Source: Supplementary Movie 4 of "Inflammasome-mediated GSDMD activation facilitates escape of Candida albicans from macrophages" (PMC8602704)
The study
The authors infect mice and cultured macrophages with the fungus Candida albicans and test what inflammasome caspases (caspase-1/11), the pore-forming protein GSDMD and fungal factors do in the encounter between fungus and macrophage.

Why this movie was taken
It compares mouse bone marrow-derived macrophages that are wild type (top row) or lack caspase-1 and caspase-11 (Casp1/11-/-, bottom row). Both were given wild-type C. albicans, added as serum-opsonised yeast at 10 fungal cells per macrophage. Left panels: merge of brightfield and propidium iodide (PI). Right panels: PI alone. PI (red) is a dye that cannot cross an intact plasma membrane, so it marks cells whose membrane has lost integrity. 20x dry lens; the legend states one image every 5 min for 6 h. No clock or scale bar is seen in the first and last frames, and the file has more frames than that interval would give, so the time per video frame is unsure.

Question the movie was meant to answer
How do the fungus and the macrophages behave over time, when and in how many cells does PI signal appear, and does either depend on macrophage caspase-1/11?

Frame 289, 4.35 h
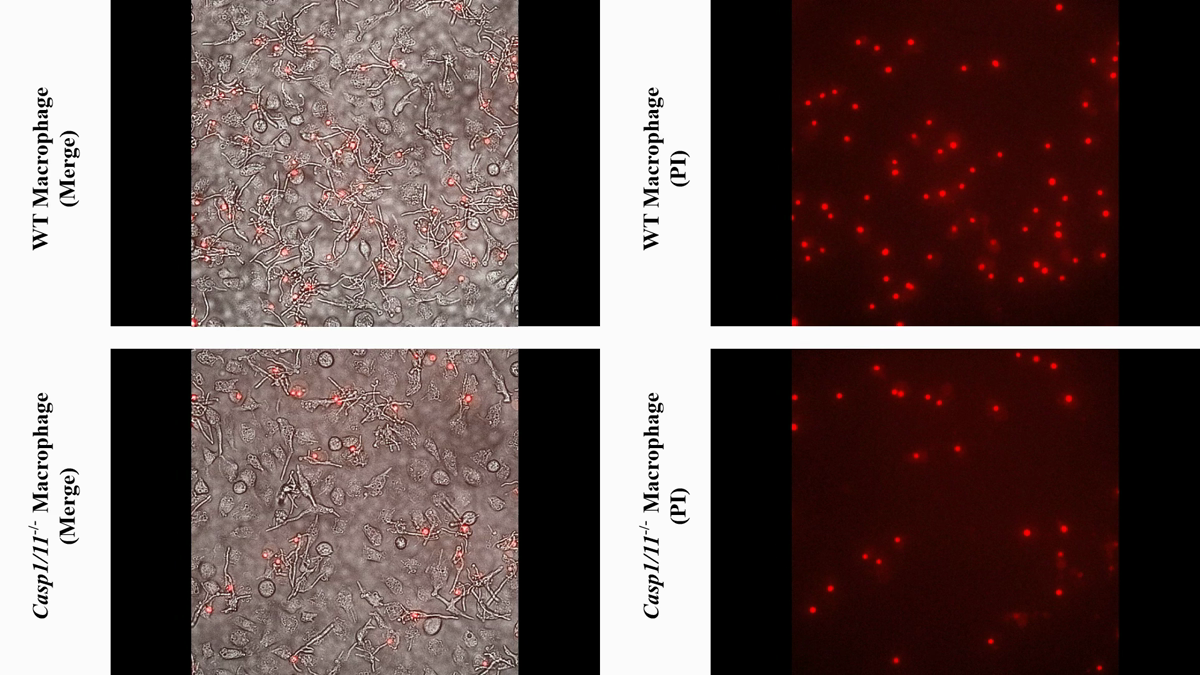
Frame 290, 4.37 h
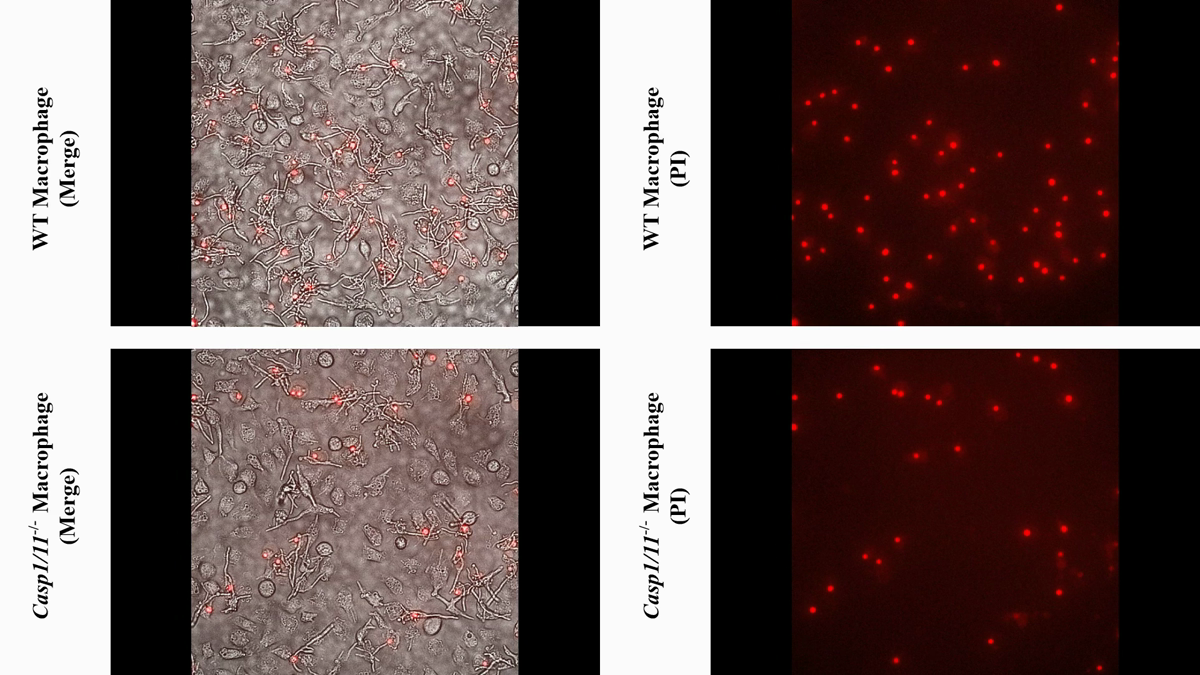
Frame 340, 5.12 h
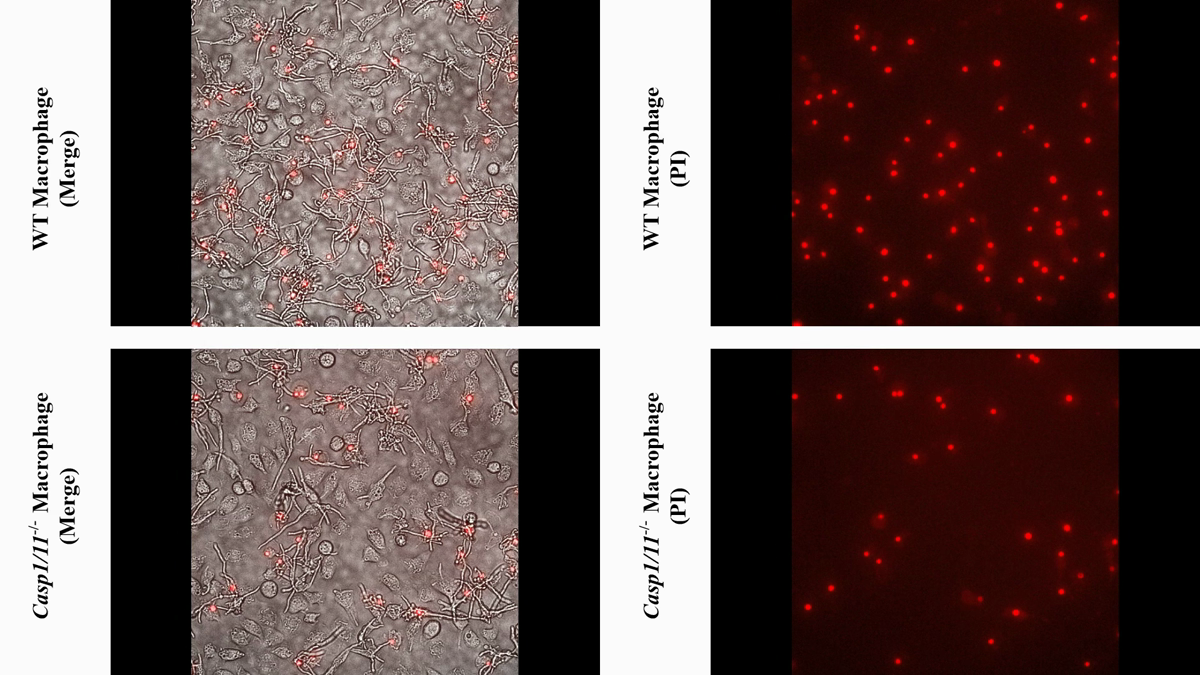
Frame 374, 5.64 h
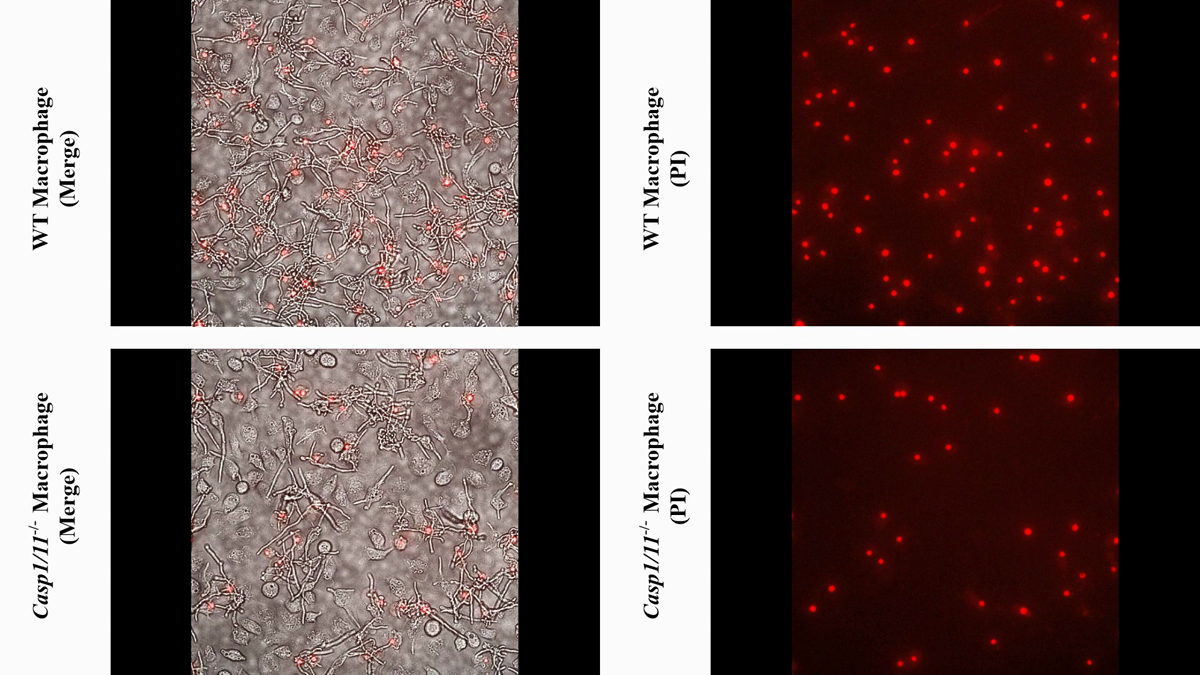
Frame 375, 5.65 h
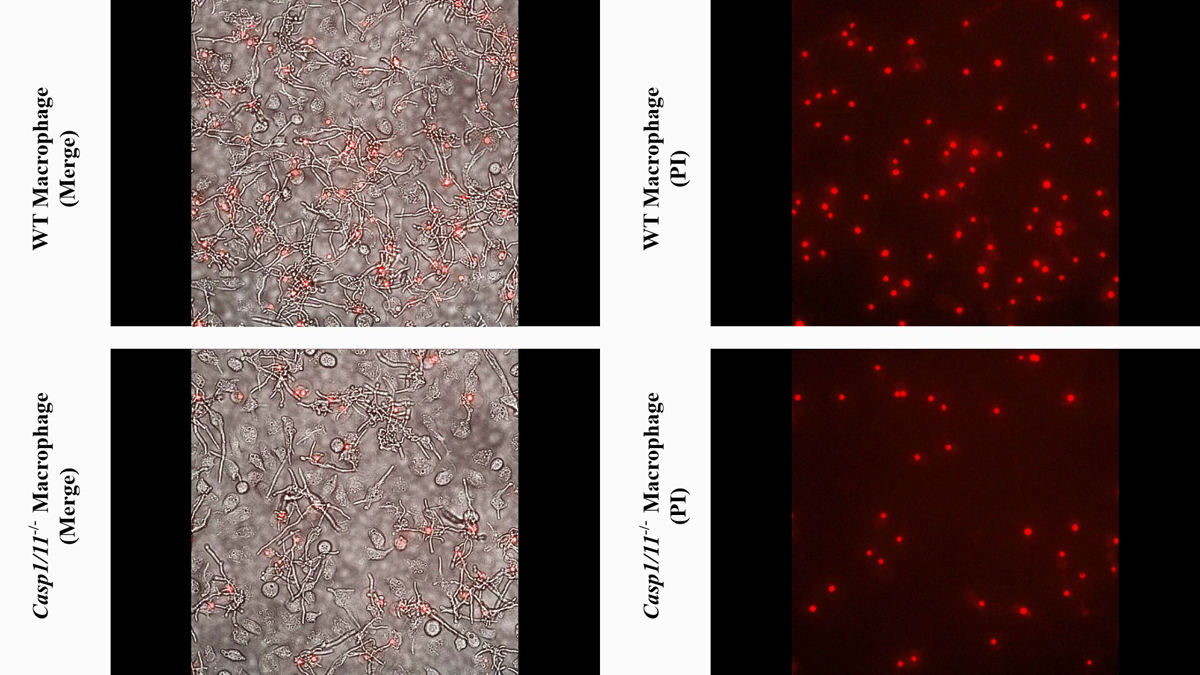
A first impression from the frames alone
A long-dead knockout nucleus moves against a newer dead neighbour, then moves back. Seen: the two spots are clearly separate at 4.11-4.44 h, almost touch from 4.62 to about 5.14 h, and are separate again from 5.30 h, while nearby PI spots in the same panel largely hold position. The older nucleus does most of the moving, out and back. The notes explain shifted nuclei as one-way pushing by hyphae, which does not easily give a return. Inference: the corpse may be dragged by a crawling PI-negative macrophage, held by an elastic tether (hypha, membrane strand or chromatin), or rocked by a hypha that bends and slips.

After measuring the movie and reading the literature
One dead cell's nucleus slides and returns
One dead macrophage's nucleus slid about half a cell width along a fungal filament and came back within roughly an hour, while a live-looking macrophage spread along the same filament and a second filament closed over the dead cell; which of these moved it was not shown.

The movement is real, but it is one event and its cause is not shown. Two attempts to measure the edge of the suspected macrophage failed or gave no correlation with the corpse's position, and some corpses that stay still also touch a live-looking cell (at least 2 of 15). No test of force or attachment can be made on this recording.

In the Casp1/11-/- field, a nucleus PI-positive from the first frame slid toward a newer dead neighbour and went back. Corrected for drift, the gap fell from 13.2 px to about 4.5 px and reopened to 14.7 px. The old nucleus moved up to 11.2 px and returned to within 0.3 px. Whole-panel drift was under 3 px, and the track is unbroken. Several other nuclei move as far, but they do not come back: this is the largest return among 299 tracks in six panels, and only 3 exceed 6 px. The newer nucleus also moved 4-5 px, which accounts for the early part of the separation.

The PI-only panel runs about 18 frames behind the merge, so the brightfield must be read on its own clock. There, a granular PI-negative macrophage wraps the tip of a hypha growing from the corpse's cluster. It spreads along the hypha in a thin sleeve, and as the sleeve reaches the corpse, nucleus and ghost cytoplasm shift away. About half an hour later the cell shortens, its front withdraws and the nucleus returns. The cell stays PI-negative. This sequence was judged by eye. I give 50% to the macrophage as the cause of the outward move.

The return has a rival at least as good. A free hypha above the corpse swings from 60 degrees to 18 at merge frame 330, then to 12 and about 0 over the next two acquisitions, exactly when the nucleus moves toward the open end of the wedge. Against it, the first 42 degrees of closure did not move the nucleus that way, and angle and position do not correlate over the whole series. At 5-minute sampling the two causes cannot be separated. The first reader's crawling macrophage and bending hypha both stay possible; no tether is seen.

Two smaller cases occur, in Movie 5 (KCl) and Movie 1 (WT); no genotype effect can be claimed.

The source text passages, Fig. 8, review file and supplementary legends examined do not report this. The nearest opened paper, PMC3430864, already shows a second macrophage engulfing an exposed hypha, stretching and retracting alive. What is left as new is one corpse moving out and back alongside.

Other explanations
(1) Hyphal wedge. Measured angle of the free hypha above the corpse: 60 deg at merge 250, 54 at 271, 44 at 290, 30 at 310-315, 20 at 325, 18 at 330, 12 at 336, about 0 at 341 (the fit is wrong at 345). The last two steps, which are the return, are the closing of the V, and the corpse moves to its open end: 45% for the return. Against: most of the closure (60 to 18 deg) gave no leftward move, the whole series shows no correlation of angle with corpse position (rho -0.33, p 0.12; steps 0.08, p 0.74; A is partly merged with B at 290-305 and the angle fit fails at 345), and it does not explain the outward move. (2) Recoil of an elastic tether or squeezed ghost cytoplasm: fits the return to 0.3 px, but no strand is resolved; 15%. (3) Movement of the hyphal cluster or of the corpse's own attachments: not tested separately; about 25% for the outward move. (4) Drift, focus or a replaced spot: excluded. (5) Attraction between the nuclei: no support.

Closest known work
PMC3430864 (opened, read whole): a hypha growing from one macrophage is engulfed by a second, which stretches extensively, then its membrane retracts from the hypha and it stays viable. Same: second live macrophage, engulfment of an exposed hypha, stretch and retraction. Differs: J774.1 cells, no corpse moved. Left as new: only that a neighbouring corpse moved out and back meanwhile, in one event. PMC8053999 (opened by keyword): macrophages fold hyphae; no corpse movement in passages read. PMC5897098 (abstract only): partly engulfed hyphae in frustrated phagosomes with an actin cuff. PMC11695261 (abstract only): filopodia on pyroptotic corpses; a possible tether, but GSDMD-dependent.

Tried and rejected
Drift, focus and identity swap: rejected. Sleeve edge from brightfield texture, two versions: failed or no correlation (rho -0.19 to 0.01 for level, -0.22 to 0.22 for steps). Contact control: against contact as a sufficient cause. First crop was the wrong place; first tracking script printed nothing. Caspase dependence: scores above 4 px in 5/30 KO versus 1/66 WT tracks here, but 0/31 Gsdmd-/- versus 1/61 WT and 2/37 KCl versus 2/74 untreated; one field each, no genotype claim. A Movie 5 untreated candidate (5.6) lies in a growing hyphal cluster and was not counted.

